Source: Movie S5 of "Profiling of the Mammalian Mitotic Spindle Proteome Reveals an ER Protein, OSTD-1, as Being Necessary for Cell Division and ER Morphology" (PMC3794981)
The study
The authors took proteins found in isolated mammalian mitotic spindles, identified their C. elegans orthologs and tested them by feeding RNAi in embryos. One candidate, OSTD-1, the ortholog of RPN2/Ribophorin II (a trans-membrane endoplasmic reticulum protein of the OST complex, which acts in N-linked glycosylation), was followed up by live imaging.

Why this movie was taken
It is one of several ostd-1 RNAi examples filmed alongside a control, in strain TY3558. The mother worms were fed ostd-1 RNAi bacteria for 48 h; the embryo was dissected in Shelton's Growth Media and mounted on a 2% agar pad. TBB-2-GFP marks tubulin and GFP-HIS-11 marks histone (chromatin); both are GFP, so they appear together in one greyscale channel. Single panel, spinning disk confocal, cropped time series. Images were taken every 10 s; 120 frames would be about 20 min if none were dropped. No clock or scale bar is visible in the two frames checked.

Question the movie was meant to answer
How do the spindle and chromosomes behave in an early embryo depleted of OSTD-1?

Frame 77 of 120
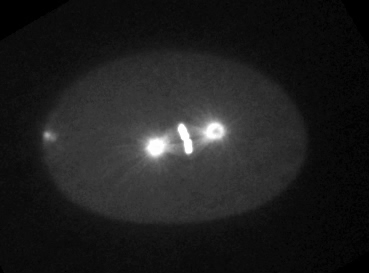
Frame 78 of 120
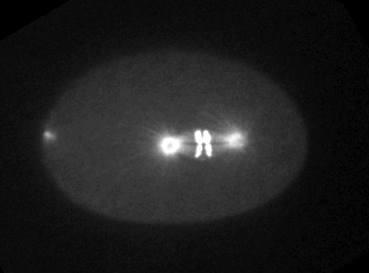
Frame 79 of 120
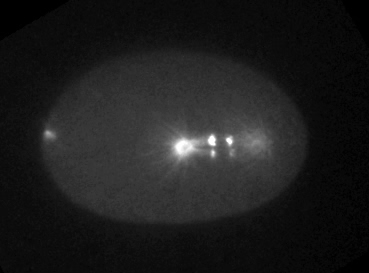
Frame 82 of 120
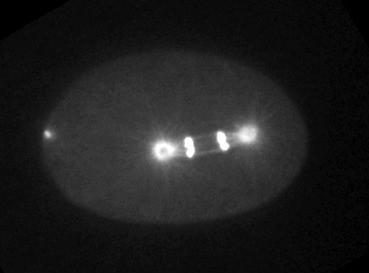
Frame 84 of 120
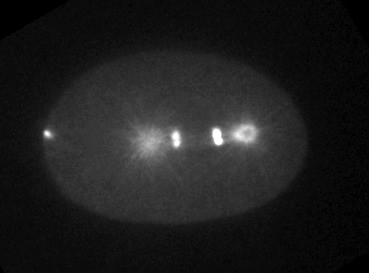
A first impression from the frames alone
The spindle overshoots toward the posterior at anaphase onset, then recoils while still elongating. Seen: the spindle sits near mid-embryo at frame 76 and far into the posterior half by frame 79, then returns while the sister sets keep parting. The cell outline and probable polar body stay put. The notes measured a peak near 70% of embryo length, against about 60% in the study's control, and a return to about 57%. Established: stronger posterior cortical pulling normally displaces this spindle. Inference: pulling is briefly very unbalanced, with delayed anterior engagement or a posterior burst, and centring or anterior forces then restore position. The late furrow site might reflect this changing spindle position.

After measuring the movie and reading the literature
Spindle overshoots toward the rear, then returns
In three of three filmed worm embryos depleted of the ER protein OSTD-1 that could be scored, the dividing spindle moved much further toward the rear of the cell than in two controls and then came part of the way back; why it does so was not tested.

The cause is untested: no force, polarity or cortical motor signal was imaged, and the movies allow no such test. What is seen is a movement, in 3 of 3 scorable depleted embryos and 0 of 2 controls, all examples chosen by the authors.

In the one-cell worm embryo the spindle forms near the middle and is drawn backward by stronger posterior pulling, so that the first cleavage is unequal. In this ostd-1 RNAi embryo the journey is exaggerated. The spindle waits tilted at mid-embryo, then within 40 s its midpoint moves from 0.50 to 0.71 of embryo length, and within about another 40 s returns to 0.58 while the sisters keep parting. The first reader was right; the peak falls at frame 80.

It is not an imaging fault. The outline and polar body stay within 3 pixels while the spindle moves 57, and chromosomes separate on nearly the control schedule.

In S6 a nearly transverse spindle swings into line, overshoots to about 0.67 and returns to about 0.57. In S2, another strain, the metaphase plate drifts to 0.78 and later comes back to about 0.60. That excursion precedes anaphase and is slow, so neither anaphase timing nor speed is shared by all three. Controls peak at 0.56-0.58 and recoil by 0.03-0.06, so the difference is one of size.

Poles could be tracked in S5, S6 and one control. In the control the anterior pole stays at 0.40, then moves to 0.27. In both depleted embryos it is carried backward by 0.11-0.18 and then travels forward to about 0.36, while the posterior pole ends near its control position. This favours weak or late anterior restraint over excess posterior pull, at about 0.4. Against it, the S5 posterior pole also recoils, and a steadily weak anterior pull would explain the end point without delay. A late posterior burst is a close rival, and eggshell permeability, known after OST knockdown, could lie upstream.

The source paper says of this movie that the spindle 'shifted toward the posterior end of the embryo at anaphase', and plots plate angle and furrow position. I found no mention of the return or of the anterior pole in what I read. Imbalance of pulling and centring is well known, and displacement can be delayed by partial gpr-1/2 or nmy-2 RNAi. This is a real, partly reported new case of a known kind. Tracking both poles in the authors' ten control and ten depleted TY3558 movies would settle how general it is.

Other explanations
1. Compressed catch-up: S4 drifts from 0.46 to 0.54 during metaphase, whereas S5 and S6 wait tilted (19 and 68 degrees) and then rotate and move at once. For: 2 of 3 embryos. Against: S2 takes 80-90 s, slower than control steps, and still overshoots. About 0.25, and compatible with the main explanation.
2. Stronger posterior pull. For: S5 posterior pole reaches 0.84. Against: it settles at the control value, S6 reaches only 0.80, and S5 elongates less than control (0.40 against about 0.5 of embryo length). About 0.1.
3. Weaker centring (fewer or softer astral microtubules). For: large excursions in all 3. Against it alone: the spindle returns. About 0.1.
4. Other or indirect, about 0.15: OST knockdown makes eggshells permeable (PMC3653792). The same medium was used for S2, S5, S6 and both controls, which argues against medium differences but not eggshell-dependent effects.
5. Drift, roll of the whole embryo, splicing: rejected for S5. Out-of-plane tilt was not measured; it can change apparent length but not readily carry both poles backward together.

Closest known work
Nearest: PMC3794981 (source, opened). Same embryo and posterior shift at anaphase. Left as new: the return, its time course, and the anterior pole being carried back and then forward.
PMC13340844 (ZYG-8; passages opened). Same: weak re-centring against cortical pull in anaphase. Differs: larger transverse oscillations, mutant spindles fail to return, axial posterior-centrosome position unchanged on RNAi.
PMC5071606 (passages opened). Normal displacement begins about 100 s after NEBD and is delayed by partial gpr-1/2 or nmy-2 RNAi; no axial overshoot in the passages read.
PMC2686839 (CSNK-1; passages opened). Excess GPR-1/2 and LIN-5 give unstable, exaggerated rocking. Differs: complex pulled anterior, about half of divisions symmetric.
PMC3653792 (OST complex; passages opened). ostd-1 and ribo-1 RNAi: missegregation, cytokinesis failure, permeable eggshell; no overshoot in the passages read.
PMC13277819 (passages opened). Reports a C. elegans spindle position of 57.1%, like the final S5 value; the exact stage was cut from the passage.

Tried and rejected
Whole-embryo drift (outline and polar body steady); dropped or misordered frames (sister separation matches control); ordinary recoil (controls 0.03-0.06 against 0.11-0.18). An automatic edge finder failed because asters outshone the edge, so S4 and S6 limits were set by eye. S7 rejected as unscorable. Not tested: whether the overshoot explains the late furrow site, whether the tilt causes the overshoot, and whether it occurs in S3. A search for an ER-associated TCC-1 spindle-movement paper recalled from memory found nothing usable, so it is not relied on. Corrected on checking: S2's posterior drift lasts 80-90 s, not more than 100 s.

